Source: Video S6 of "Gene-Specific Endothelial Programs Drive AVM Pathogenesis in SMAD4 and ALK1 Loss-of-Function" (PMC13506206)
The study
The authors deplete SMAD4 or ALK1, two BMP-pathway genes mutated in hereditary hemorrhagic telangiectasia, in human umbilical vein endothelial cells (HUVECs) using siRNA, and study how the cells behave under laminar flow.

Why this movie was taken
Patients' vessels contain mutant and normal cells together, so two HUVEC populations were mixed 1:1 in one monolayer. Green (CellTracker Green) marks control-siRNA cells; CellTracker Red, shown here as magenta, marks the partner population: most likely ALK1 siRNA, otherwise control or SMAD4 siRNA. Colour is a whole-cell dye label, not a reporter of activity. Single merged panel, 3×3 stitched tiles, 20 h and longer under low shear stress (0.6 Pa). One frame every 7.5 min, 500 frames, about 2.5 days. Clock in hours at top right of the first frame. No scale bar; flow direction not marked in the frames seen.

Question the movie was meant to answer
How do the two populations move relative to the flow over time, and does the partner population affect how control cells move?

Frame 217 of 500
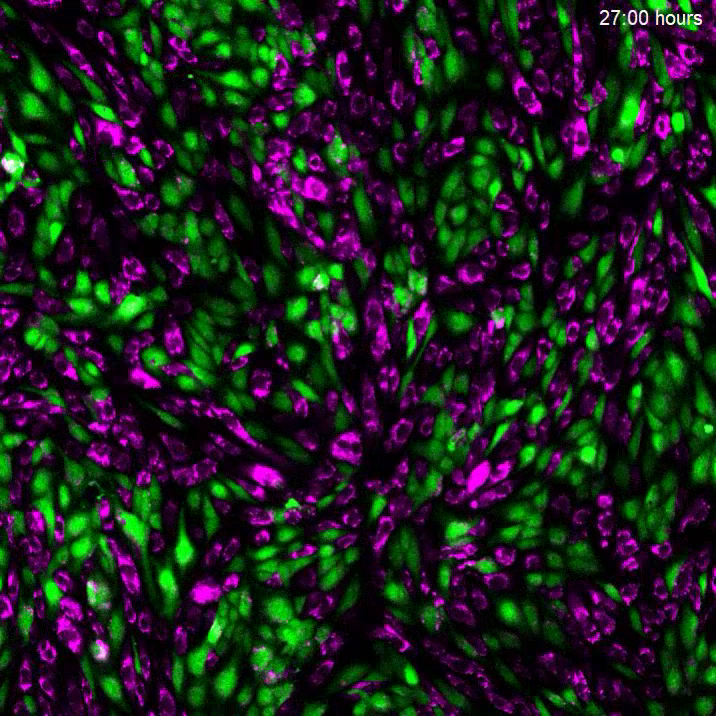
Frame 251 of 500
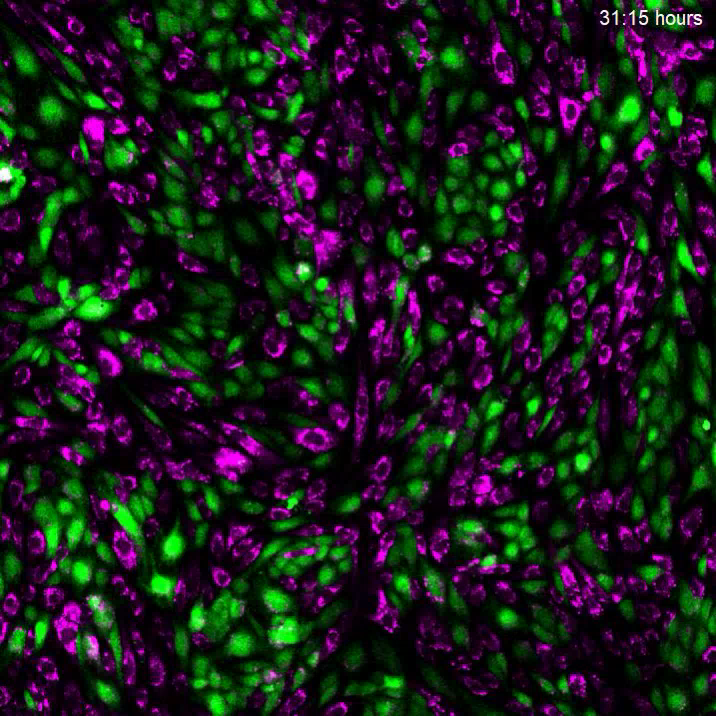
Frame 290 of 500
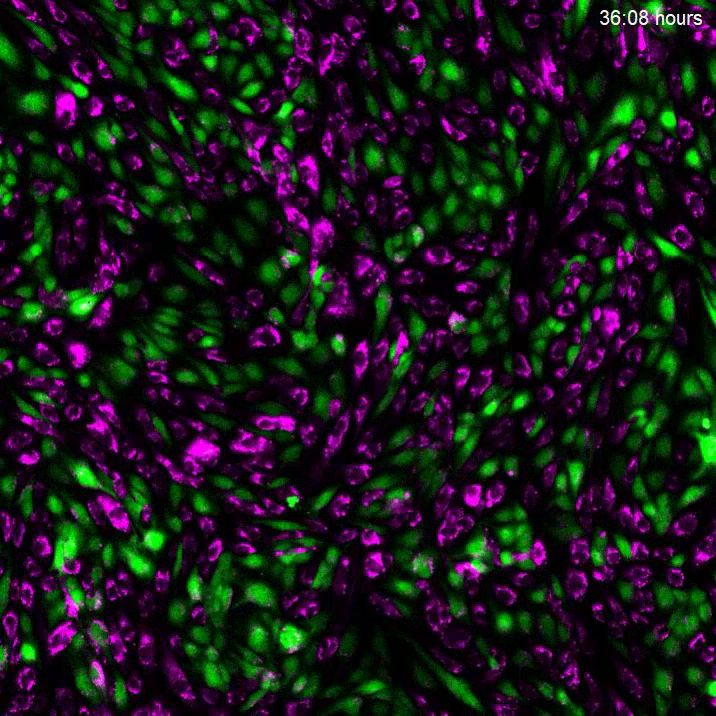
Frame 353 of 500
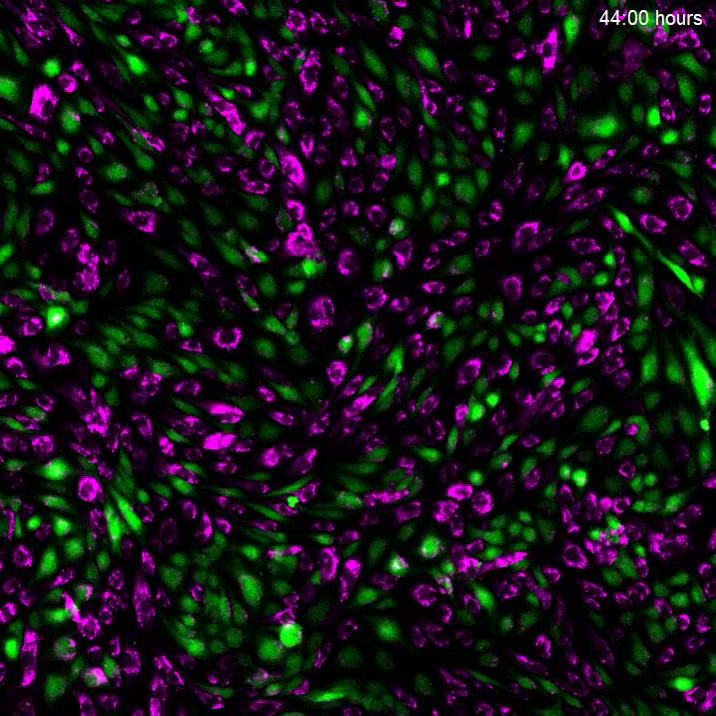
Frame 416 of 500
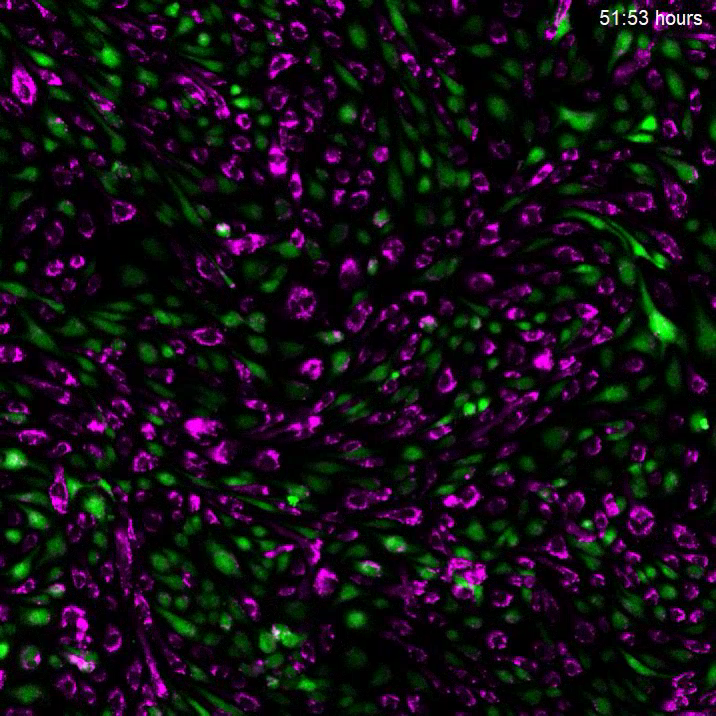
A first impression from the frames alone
Mobilisation starts at the leading side of the field and spreads rearward through the sheet. From about 27 h cells in the left half move fastest, and they move leftward. The centre and right follow at about half that pace and catch up by 32-36 h, with the lower right joining by about 48 h. Movement therefore recruits cells in the direction opposite to travel, as expected if leaders pull or free up space for the cells behind them. A cue that each cell reads independently would be expected to start everywhere at once. The inference is a rearward unjamming or junctional-polarity wave. A gradient in density, dye load or shear across the field could give the same order.

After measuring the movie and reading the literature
Swirling vessel cells align; no proven wave
A mixed sheet of vessel-lining cells that is already swirling turns, over about 20 hours, to move together in one direction; the left of the field gains leftward speed somewhat earlier than the right, but one field cannot show that a wave passes backward from leaders to followers.

The front tests are weak, and that comes first. In this field the window-by-window onset test would detect a delay only at about 3 h per column, and the bootstrap of the column fit spans -3.0 to 4.7 h per column. The data do not establish a rearward wave and do not rule one out.

What is seen is a change of heading. Directional order of 6 h velocities climbs from 0.14 to 0.95, and left-moving windows rise from 30% to 98%. Cells move from the start: mean speed is 2.81 px/h before 18 h and 2.64 after 40 h. Early speed may be inflated by poor matches, and persistent speed rises 28%, by more than a quarter in 40 of 81 windows. "Mobilisation" overstates this, but a modest speeding-up is possible.

The first reader saw something real. Left-moving windows by left, centre and right third (27 each) go from 9/2/13 at 18-22 h to 21/10/13 at 28-31 h and 24/19/20 at 34-38 h. The left therefore gains most around 27-31 h, yet the right was ahead before that. Half-times of the averages run 27.75, 29.25 and 32.75 h. Two debris spots stay put, so this is not stage drift.

Evidence on a wave is mixed. For it, the fitted gradient is positive in 3 of 3 mosaic movies, clearly in one, other5, where 8 of 9 rows also agree. Against it, in the movie in question onset is unrelated to position (76 of 81 windows, rho -0.06), only 3 of 9 rows start later toward the right, there is no lag between left and right, and heading is most leftward on the right at 18-22 h. Two tracked monocultures show no left-first order. My own alternative, local patches, is visible in the maps, but onset times do not cluster significantly (p 0.16). Density and cell axis correlate with leftward speed more than with onset. The mechanism is untested.

The paper already reports the late turn against flow, earlier beside siALK1 than beside control cells, averaged over the field. Its Figure 4 could not be opened; the only supplement shows blots. Backward waves of directionality are known from wound edges (PMC4109844), but no edge is visible here.

I put a field-wide, uneven turn at about 70% and rearward recruitment at about 20%. Replicate fields with marked flow and a wider view would decide.

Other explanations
(a) Rearward recruitment: about 20%. For: left-first third averages; positive gradient in 3 of 3 mosaics, clear in 1. Against: rho -0.06, 3 of 9 rows, no lag, right-side heading ahead at 18-22 h; no left-first order in 2 nuclear monocultures. No free edge or leader is visible. A true unjamming is less likely, since cells move from the start.
(b) Density: possible contributor. Sparser windows drifted left faster at 30 h (rho -0.37), but density did not predict onset (rho 0.12 at 30 h; strongest -0.29 at 56 h). Counts by thirds 408/414/417.
(c) Local cell axis: possible contributor. rho 0.37 with leftward speed at 30 h and 0.47-0.48 at 48-56 h; with onset 0.18 or less in size.
(d) Dye load or magenta fraction: rho 0.21-0.33 with leftward speed at 27-36 h, confounded by fading.
(e) Shear gradient: cannot be measured here.
(f) Stage drift or gross PIV bias: excluded as the cause of the drift.
Rivals b-e could accompany either main reading.

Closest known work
Nearest: PMC13506206 (source, opened) reports the same delayed turn, averaged over the field. What it leaves is the spatial order of the turn, which is unresolved here.
PMC11741317 (preprint, opened): same initial delay and later recovery; no spatial order in the passages read.
PMC4109844 (opened): backward-propagating waves of coordination and directionality from wound edges in epithelial and tumour cells. Same idea; differs in having a free edge and no flow.
PMC13731646 (opened): microvascular endothelium under shear gradients becomes coordinated and moves against flow while slowing. Differs in cells, device and immediate onset.
PMC9160721 (opened): agent-based model of force transmission with mixed polarity; theory.
PMC7235313 (not opened, search only): modelled polarisation wave from a leading edge.

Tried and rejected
My first version said that speed was unchanged, that a wave was about 8% likely and that patches were shown. Checks weakened all three, so each is narrowed here. PIV at 0.5 h lag risked zero-locking and was replaced by 1.5 h. The first nuclear tracking returned nothing and was rerun for other1 and other2. Per-window onset by change point is noisy and underpowered. Early PIV matches are weak (mean correlation 0.37 in main) and may inflate early speed. In main, a shift-null on the plane fit was borderline (p 0.049), with its slope mainly across travel. Density is a peak count from the dyes, not nuclei.

